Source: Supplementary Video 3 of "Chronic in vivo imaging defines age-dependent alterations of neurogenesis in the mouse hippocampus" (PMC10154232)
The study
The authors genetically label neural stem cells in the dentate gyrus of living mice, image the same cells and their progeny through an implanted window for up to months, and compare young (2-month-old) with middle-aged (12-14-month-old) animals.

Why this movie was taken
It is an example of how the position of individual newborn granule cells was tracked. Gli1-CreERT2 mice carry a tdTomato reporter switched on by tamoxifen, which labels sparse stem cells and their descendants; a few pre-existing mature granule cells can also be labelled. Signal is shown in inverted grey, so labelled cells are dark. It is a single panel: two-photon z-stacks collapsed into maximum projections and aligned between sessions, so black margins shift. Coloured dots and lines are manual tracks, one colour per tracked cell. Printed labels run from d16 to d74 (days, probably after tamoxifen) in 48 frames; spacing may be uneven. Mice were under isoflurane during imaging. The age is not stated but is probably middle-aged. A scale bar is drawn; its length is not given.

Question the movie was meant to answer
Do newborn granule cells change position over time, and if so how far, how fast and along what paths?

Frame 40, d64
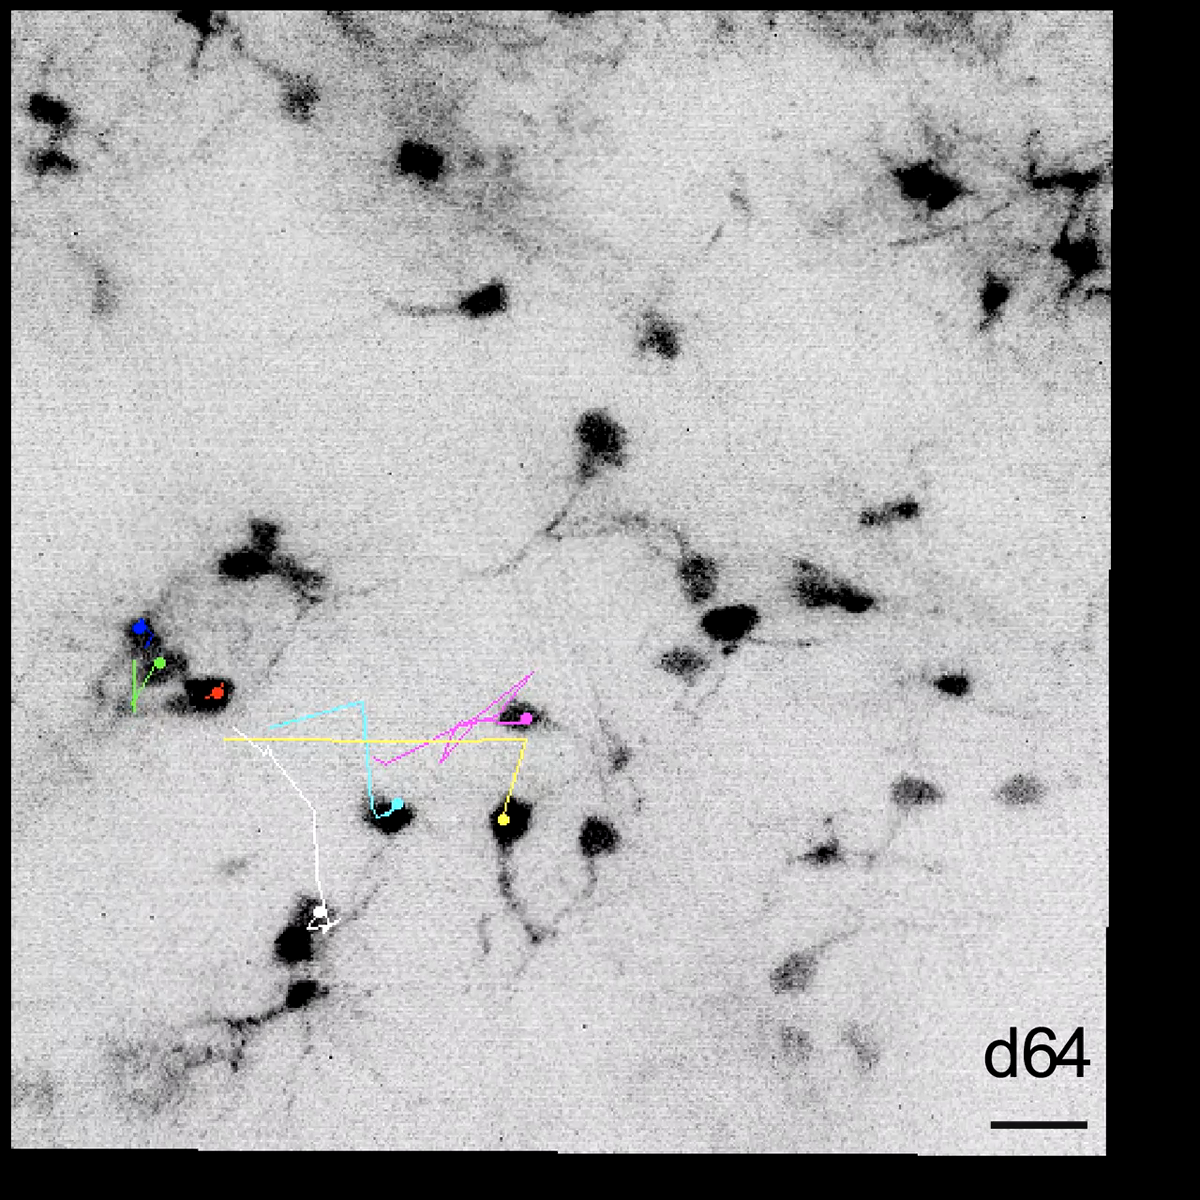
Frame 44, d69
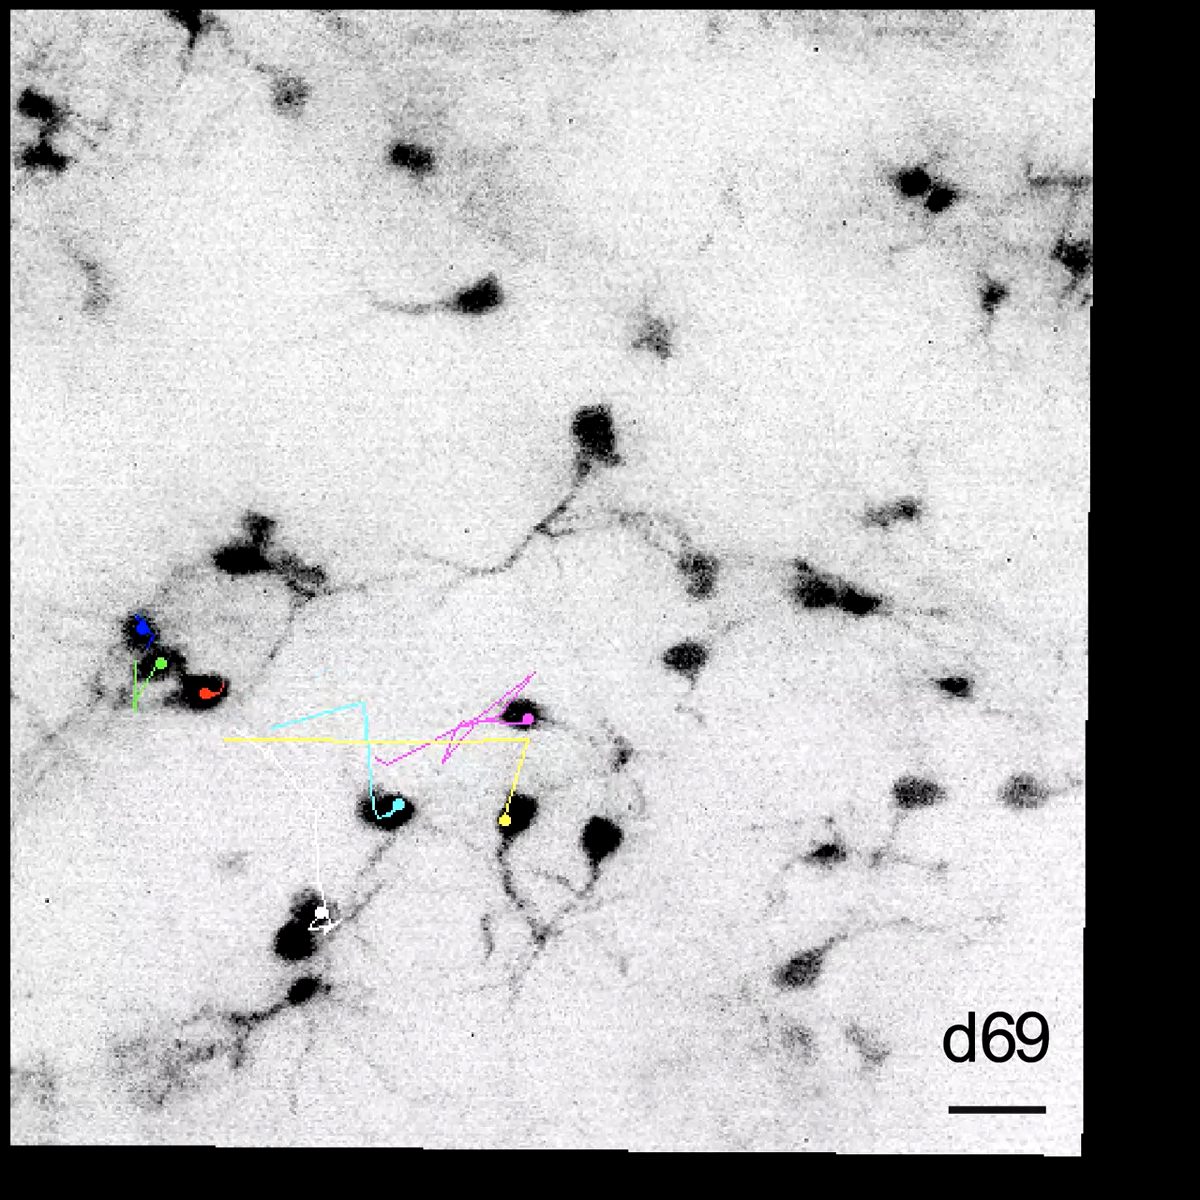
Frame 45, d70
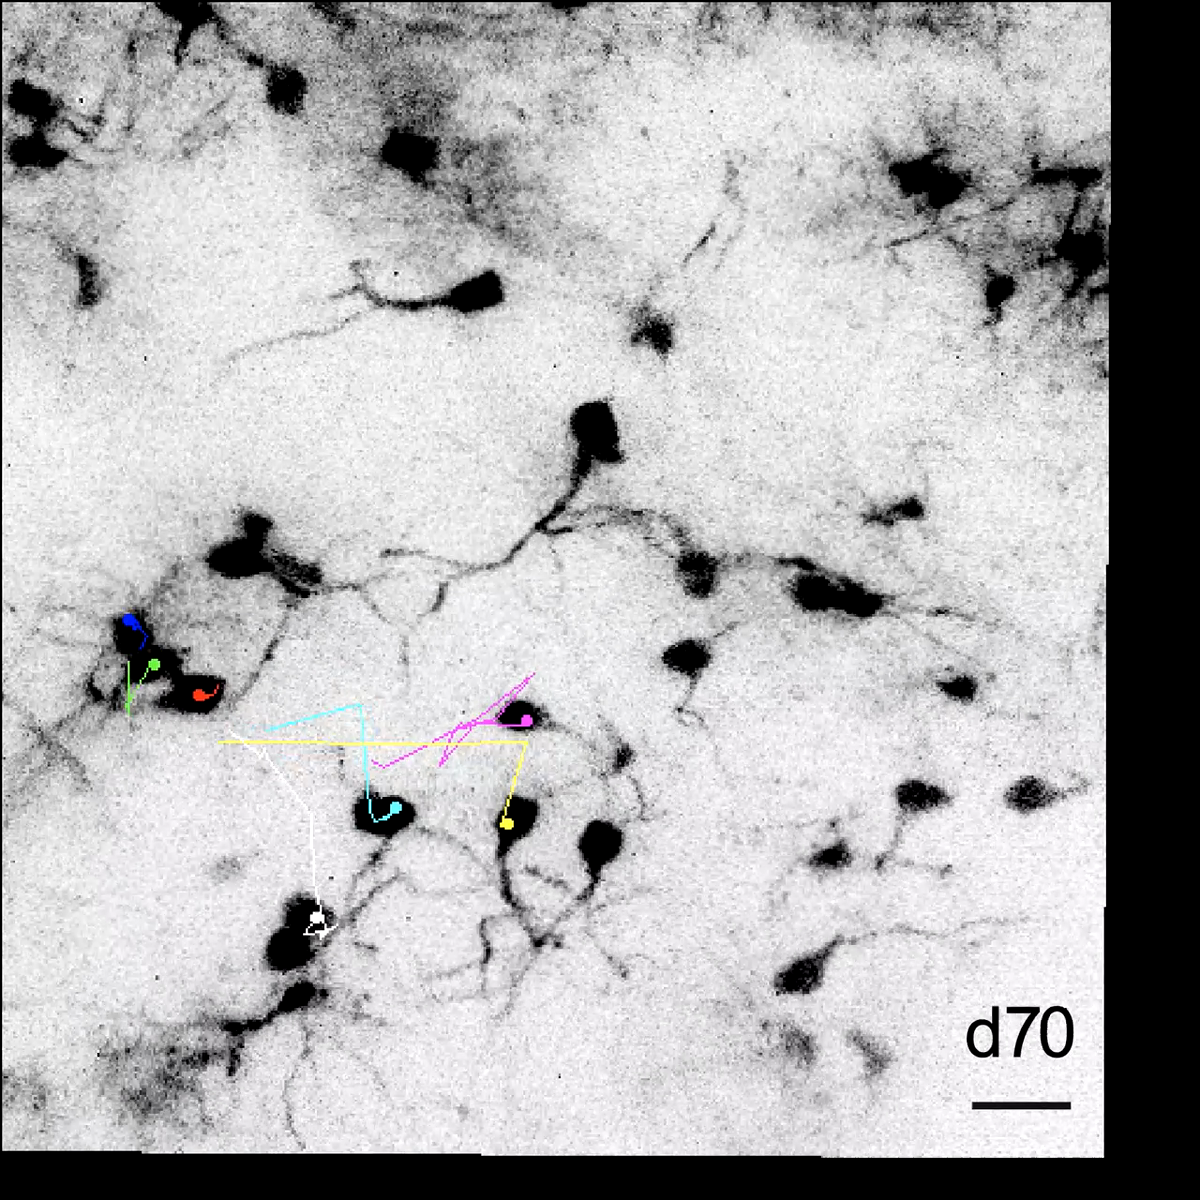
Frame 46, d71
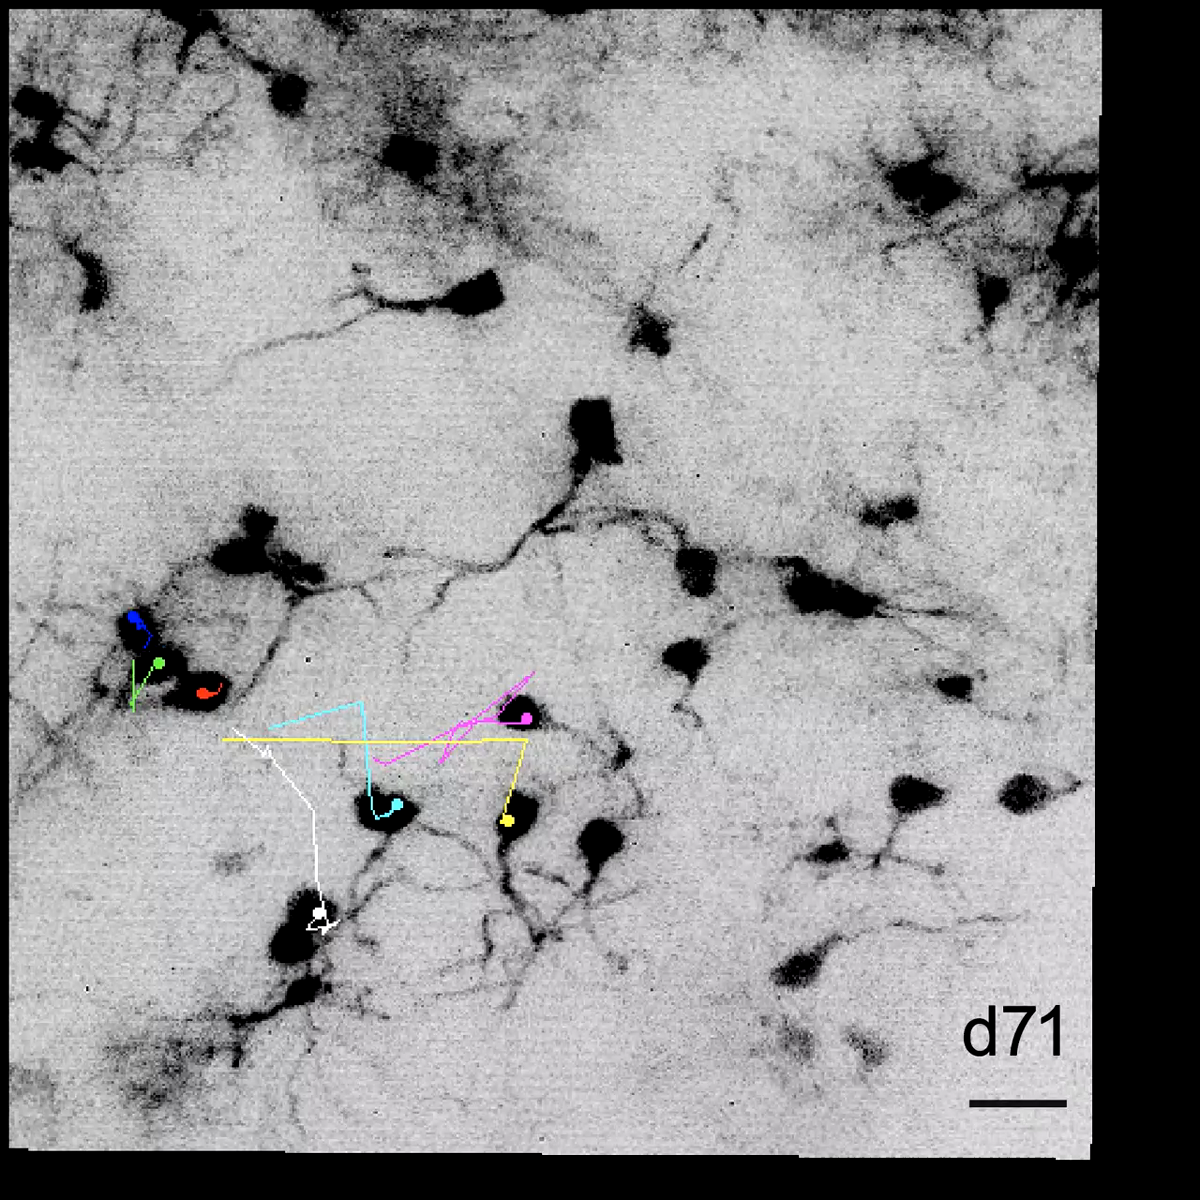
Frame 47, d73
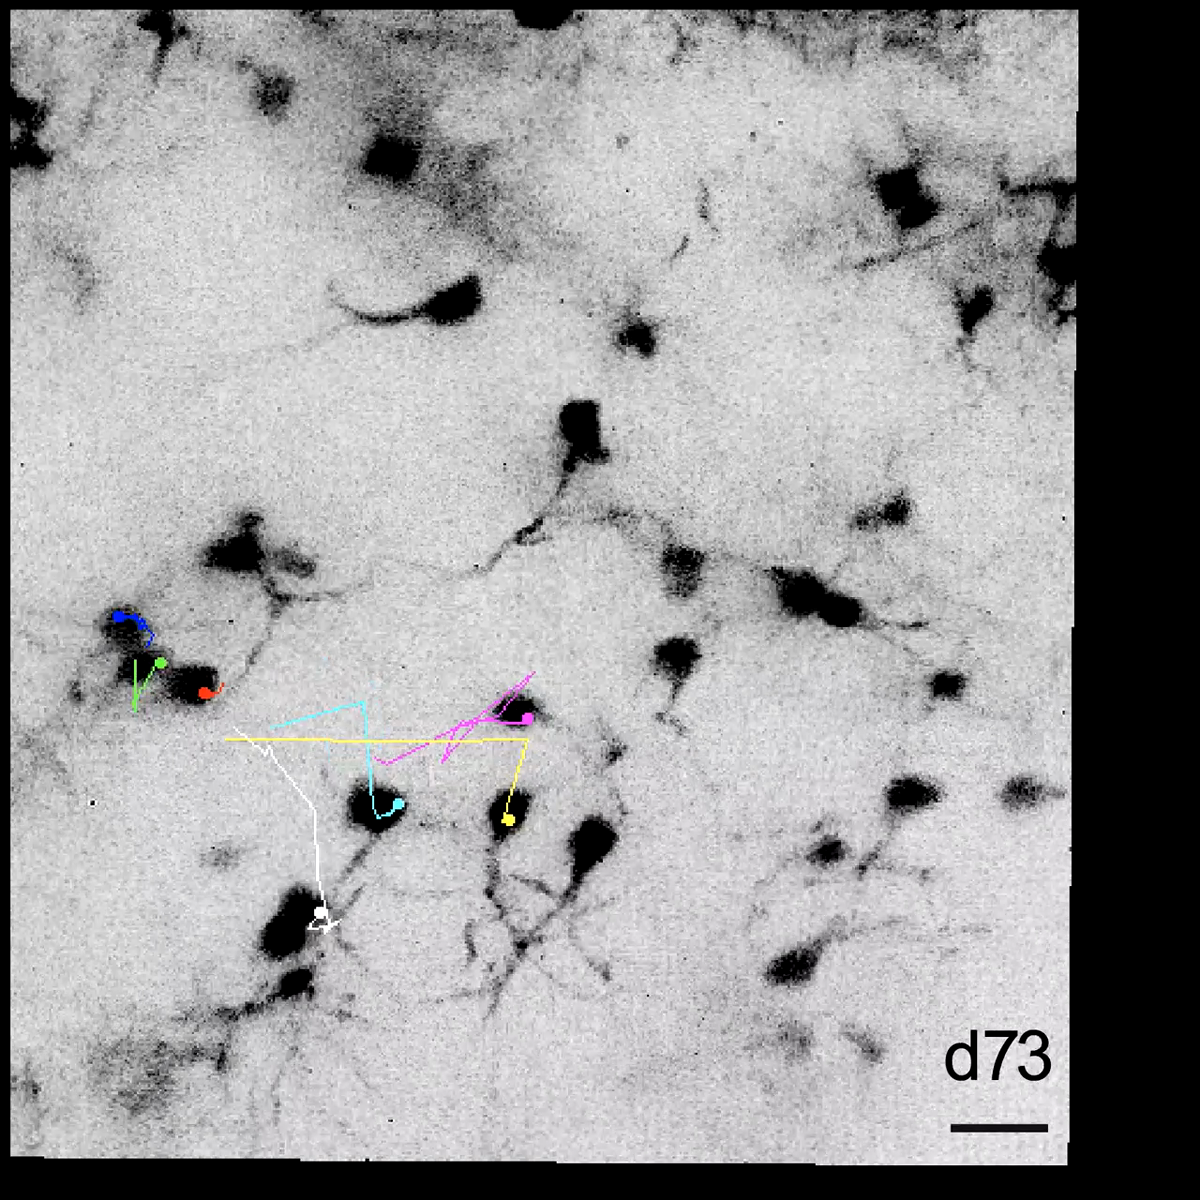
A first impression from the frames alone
The presumed cell death could instead be a soma sliding along its own process onto a neighbour's place. Seen: at d65 a dark soma and a pale soma lie roughly half a bar apart. At d66 the dark one is gone and the pale one's position holds a dark soma with a process. By d60-d61 the dark cell already had a thin process pointing towards the pale cell. At d69-d71 a fine arc runs from the surviving soma back towards the vacated site. Inference: three histories fit. The dark cell died and its neighbour brightened; the dark cell translocated and now overlaps or replaced the pale one, leaving a trailing process; or the neighbour grew as the dark cell died. My earlier high confidence in loss should be reduced to 'one fewer resolvable soma'. Late translocation of a neuron that already has processes, or brightening coupled to a neighbour's death, would both be unusual.

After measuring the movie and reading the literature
A young neuron vanishes; its neighbour stays put
In the single event examined, a bright new cell with branches disappears between two imaging sessions one day apart while the paler cell beside it stays in place, so it most likely died (a kind of late loss the paper already counts) rather than sliding onto its neighbour.

Depth, nuclei, debris and microglia cannot be examined here, so death is an inference and the evidence is a single event in one animal.

The first reader asked whether an apparent loss at d65-d66 was a neuron sliding along its process onto a paler neighbour. Two bodies about 12 um apart are visible in 8 of 8 sessions from d58 to d65, a dark soma below the stem-like cell and a pale soma below left of it. From d66 to d74 the dark one is missing in 7 of 7 sessions; at d66 its site falls from 215 to 34 grey levels against noise of 4. No new soma appears elsewhere.

Sliding predicts that the receiving soma gains fluorescence and size. To see what that would look like, the dark soma was digitally moved onto the pale one in four pre-loss frames, three ways. All 12 merges gave a body of 1703-1978 px and signal 313-439; the real survivor was 1282 px and 198, essentially the pale cell of the day before (1291 px, 121) under a brighter display. Its position moved no more than usual between sessions. The dark cell's descending process vanished with it; its horizontal one weakened strongly. Averaged frames show that this descending process ran beside the pale soma, and that the pale soma already had its own hooked process where the survivor has it later, although that process is faint on d65 itself.

Two measurements lean the other way. The pale cell rose 1.64-fold at d66 while three other newborn cells rose 1.32 to 1.51-fold, and it is the only gain patch in the d65-d66 map. But this relative step lies within the scatter of other cells and reversed at the next session, so coupled brightening is not supported. The fine arc seen later is real; whether it existed behind the dark soma could not be settled.

The likely history is loss of a young neuron within a day and independent growth of its neighbour. The cell was resolved by d41, so at least 24 days passed before loss, which falls in the sparse late tail of the paper's middle-aged histogram. The paper scores disappearance as death, illustrates clean late disappearance and dying cells next to survivors, and shows this field in Fig. 4b without these days. Nothing new in kind remains.

The observation of one fewer resolvable soma is right; lowering confidence in loss was not warranted. The refutation test is met in projection for size, place and process, but not for depth or debris.

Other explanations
1) Dark soma translocated onto the pale one, about 2%. 12 of 12 simulated merges are larger, brighter and more saturated than reality. It survives only if the mover shrank and dimmed greatly at the same time.
2) Dark cell replaced a pale cell that died at once, about 1%. Replacement simulations fail too (4 of 4).
3) Neighbour brightening coupled to the death, about 3%. For: the pale cell is the only gain patch at d66 and rises more than three references. Against: step within scatter and reversed next session. One event cannot establish coupling.
4) Dark cell left the imaged depth, about 4%; the absence lasts through d74 and its descending process is gone too. The paper considers exit from the field extremely unlikely. Depth cannot be checked.
5) Reporter loss or rupture other than death, or slice error, about 5%; 7 of 7 later sessions agree, so a one-session focus error is excluded.

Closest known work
Nearest: PMC10154232 (source, opened). Same: late death of newborn neurons scored by disappearance in near-daily imaging, with dying cells beside survivors. Left as new: nothing beyond one unlisted example. PMC7613637 (opened): states a second selection phase about 1-3 weeks after birth and competition for integration; population counts, not live imaging; this cell is slightly past that window. PMC7044727 (opened): most newborn hippocampal cells undergo apoptosis and are rapidly phagocytosed by microglia, consistent with missing debris; no single-cell series of this kind. The related young-mouse live-imaging study was not available in the open collection at the id tried and was not checked.

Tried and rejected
Repeated or spliced frames: none, successive frames differ by 9-49 grey levels after the first. Soma reappearing elsewhere: none at d66; other pairs give many hits when gain or alignment changes, notably d69-d70. Debris: residual signal 34 at d66, 42 on d70-d71, so none is claimed. Arc outside the old dark soma: contrast 17-29 before loss, 7-42 after, contaminated by the bright cluster beside it; inconclusive as to whether the arc existed before. Claim of sub-pixel positional stability withdrawn: session steps reach 3.9 px. General brightening d57-d58: display or session change, since stem-like cells change too.

